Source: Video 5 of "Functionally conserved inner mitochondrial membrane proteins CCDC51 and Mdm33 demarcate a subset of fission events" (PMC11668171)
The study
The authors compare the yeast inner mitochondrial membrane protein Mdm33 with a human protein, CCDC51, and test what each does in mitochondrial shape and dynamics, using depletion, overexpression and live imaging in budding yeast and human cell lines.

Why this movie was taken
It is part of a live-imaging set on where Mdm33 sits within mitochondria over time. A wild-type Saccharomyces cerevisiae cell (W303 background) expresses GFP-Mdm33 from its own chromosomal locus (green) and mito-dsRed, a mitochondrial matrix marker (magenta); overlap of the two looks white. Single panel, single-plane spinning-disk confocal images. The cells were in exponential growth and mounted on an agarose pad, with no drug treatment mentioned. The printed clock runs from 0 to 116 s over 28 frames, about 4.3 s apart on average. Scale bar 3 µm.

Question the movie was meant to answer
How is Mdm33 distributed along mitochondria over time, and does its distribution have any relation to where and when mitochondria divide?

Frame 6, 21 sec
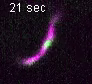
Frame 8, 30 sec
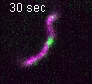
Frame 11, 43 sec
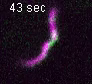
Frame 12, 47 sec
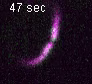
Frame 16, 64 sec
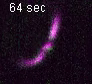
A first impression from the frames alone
Mdm33 spans the matrix-poor neck, then leaves it within one interval and reappears in both arms. Seen: at 43 s Mdm33 forms an elongated bridge where matrix signal is weak. By 47 s the bridge has mostly gone, Mdm33 is spread along both arm ends and the matrix interruption remains. The earlier measurement found little overall loss relative to matrix. Inference: the assembly may fall apart as the stretched inner-membrane neck breaks, each half releasing protein into its own arm, so dispersal could mark the moment of inner-membrane scission. Alternatively, disassembly could be regulated and happen before scission.

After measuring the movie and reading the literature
Mdm33 spreads out as a mitochondrion thins
In one yeast mitochondrion, a bright spot of the inner-membrane protein Mdm33 spread into both arms over roughly ten seconds while the neck thinned, but similar fading also happens without division, so it cannot be used to time the cut.

Mdm33 sits in the inner mitochondrial membrane and sometimes gathers in a bright spot where a yeast mitochondrion will divide. The first reader saw this spot bridge a matrix-poor neck at 43 s, vanish into both arms by 47 s, and proposed that dispersal marks inner-membrane cutting. The test that claim needs, a measure of inner-membrane continuity, does not exist in these files.

The two-frame picture holds for this one event. At 43 s GFP in the neck is 1.15 of its flanks while matrix is 0.67; at 47 s they are 0.63 and 0.52. Arms beside the neck carry more Mdm33 per matrix than at 30 s, and total GFP is nearly unchanged from 34 to 47 s. The protein seems to spread, not disappear, though saturation may hide some loss.

The timing needs correcting. The spot was already breaking between 34 and 38 s, and its width rose from 0.55 to 1.76 µm by 43 s. Matrix thinning was gradual too: a shallower dip was there from 21 s, under the strongest focus, and deepened as the focus spread. So there is no sharp joint event.

Specificity also fails. Across 37 yeast intervals I found four focus drops of at least 25%, and two were unrelated to division. In one, Video 4 at 52-57 s, the spot lost 38% with total signal steady and then recovered while the tubule stayed joined. Among four companion movies, two show the focus weakening before visible separation (Videos 4 and 6) and two keep it on a tip after division (Videos 7 and 8). Video 6, at about 0.9 s, shows most focal loss well before parting, with some CCDC51 still in the gap, but this is one human-cell event and its automatic trace is noisy.

I favour a reversible cluster that loosens at a thinning neck, with spread along membrane that is probably still continuous (about 50%). Movement in a single plane (25%), scission as trigger (15%) and chance turnover (8%) remain. A mutant-yeast study shows that a matrix-poor neck can keep its inner membrane, but continuity here is inference.

The source paper already reports dissipation at fission in 11 of 21 marked events and shows what looks like this event in Fig. 5 A. What remains new is only the finer order in one Mdm33 event; a two-step release is possible, seen in one of four other movies, and unproven.

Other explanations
1) Inner-membrane scission triggers dispersal, each half emptying into its own arm (first reader). About 15%. For: both near-neck arms are enriched and the dip persists to 64 s. GFP already dips in the neck at 38 s. Against: GFP spans the neck at 43 s; Video 4 loosens without division; Videos 7 and 8 keep a focus after division. Not excluded: no scission marker.
2) Focus change, local motion between channel exposures, or movement in a single plane. About 25%. For: one plane is shown, arms brighten and dim, GFP sits off the red axis at 38-43 s. Against: totals roughly hold from 34 to 47 s and near-neck arms gain GFP relative to red.
3) Unrelated cluster turnover that happened to coincide with thinning. About 8%. For: 2 of 4 sharp drops are unrelated to division. Against: the paper's 11 of 21 foci dissipating at fission, though it gives no off-division rate in the passages read.
4) Bleaching. About 2%. GFP/matrix drifts from 0.67 at 17 s to 0.47 at 64 s but recovers to 0.58 by 116 s; bleaching would not broaden a peak.
Regulated and passive loosening cannot be told apart; both fall within the favoured reading.

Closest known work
Nearest: PMC11668171 (source, opened): same movie, same basic result, foci dissipating at fission in 11 of 21 marked events. Left as new: only the finer order (spread over several frames, GFP across a matrix-poor neck, total roughly kept) in 1 Mdm33 event.
PMC11423663 (passages opened): atg44-deleted yeast constrictions keep inner membrane with little matrix signal; mutant, no Mdm33 imaging found in the passages read.
PMC5472732 (passages opened): repetitive, reversible inner-compartment constriction before division in neurons; no Mdm33 or CCDC51 in the passages read.
PMC4680886 (passages opened): Mdm33 supports fission and lies near prohibitins; no foci dynamics in the passages read.
Six searches returned no other paper on Mdm33 redistribution at a thinning neck.

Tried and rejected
Single-step loss at 43-47 s: rejected, decline and broadening began at 34-38 s.
Net disappearance: not seen from 34 to 47 s.
My own first claim that spreading starts when the matrix first thins: withdrawn, a shallower dip (0.75-0.93) is present from 21 s.
Specificity (base-rate) test: failed. Drops of at least 25% in one interval: 3 of 22 in Video 4, 1 of 15 in Video 5; 2 of the 4 accompany a thinning neck that then parts or stays interrupted.
Focus loss as the cause of the Video 4 drop: not favoured, total red and GFP held; the 5-to-6 drop had GFP x0.89, red x1.14.
Video 6 automatic neck trace jumped (e.g. frames 69, 73, 84, 86), so the single-interval coincidence of focus loss and matrix gap (frames 62-63) is weakened: neck red rebounded to 0.55-0.84 in frames 65-69. I rely on 3-frame means and images.
Video 7 tracking after about frame 65 drifts into a branch and is not used.
Channel misregistration as the whole cause of the bridge: whole-field shift is at most 0.3 px; local motion of about 1 px is not excluded.

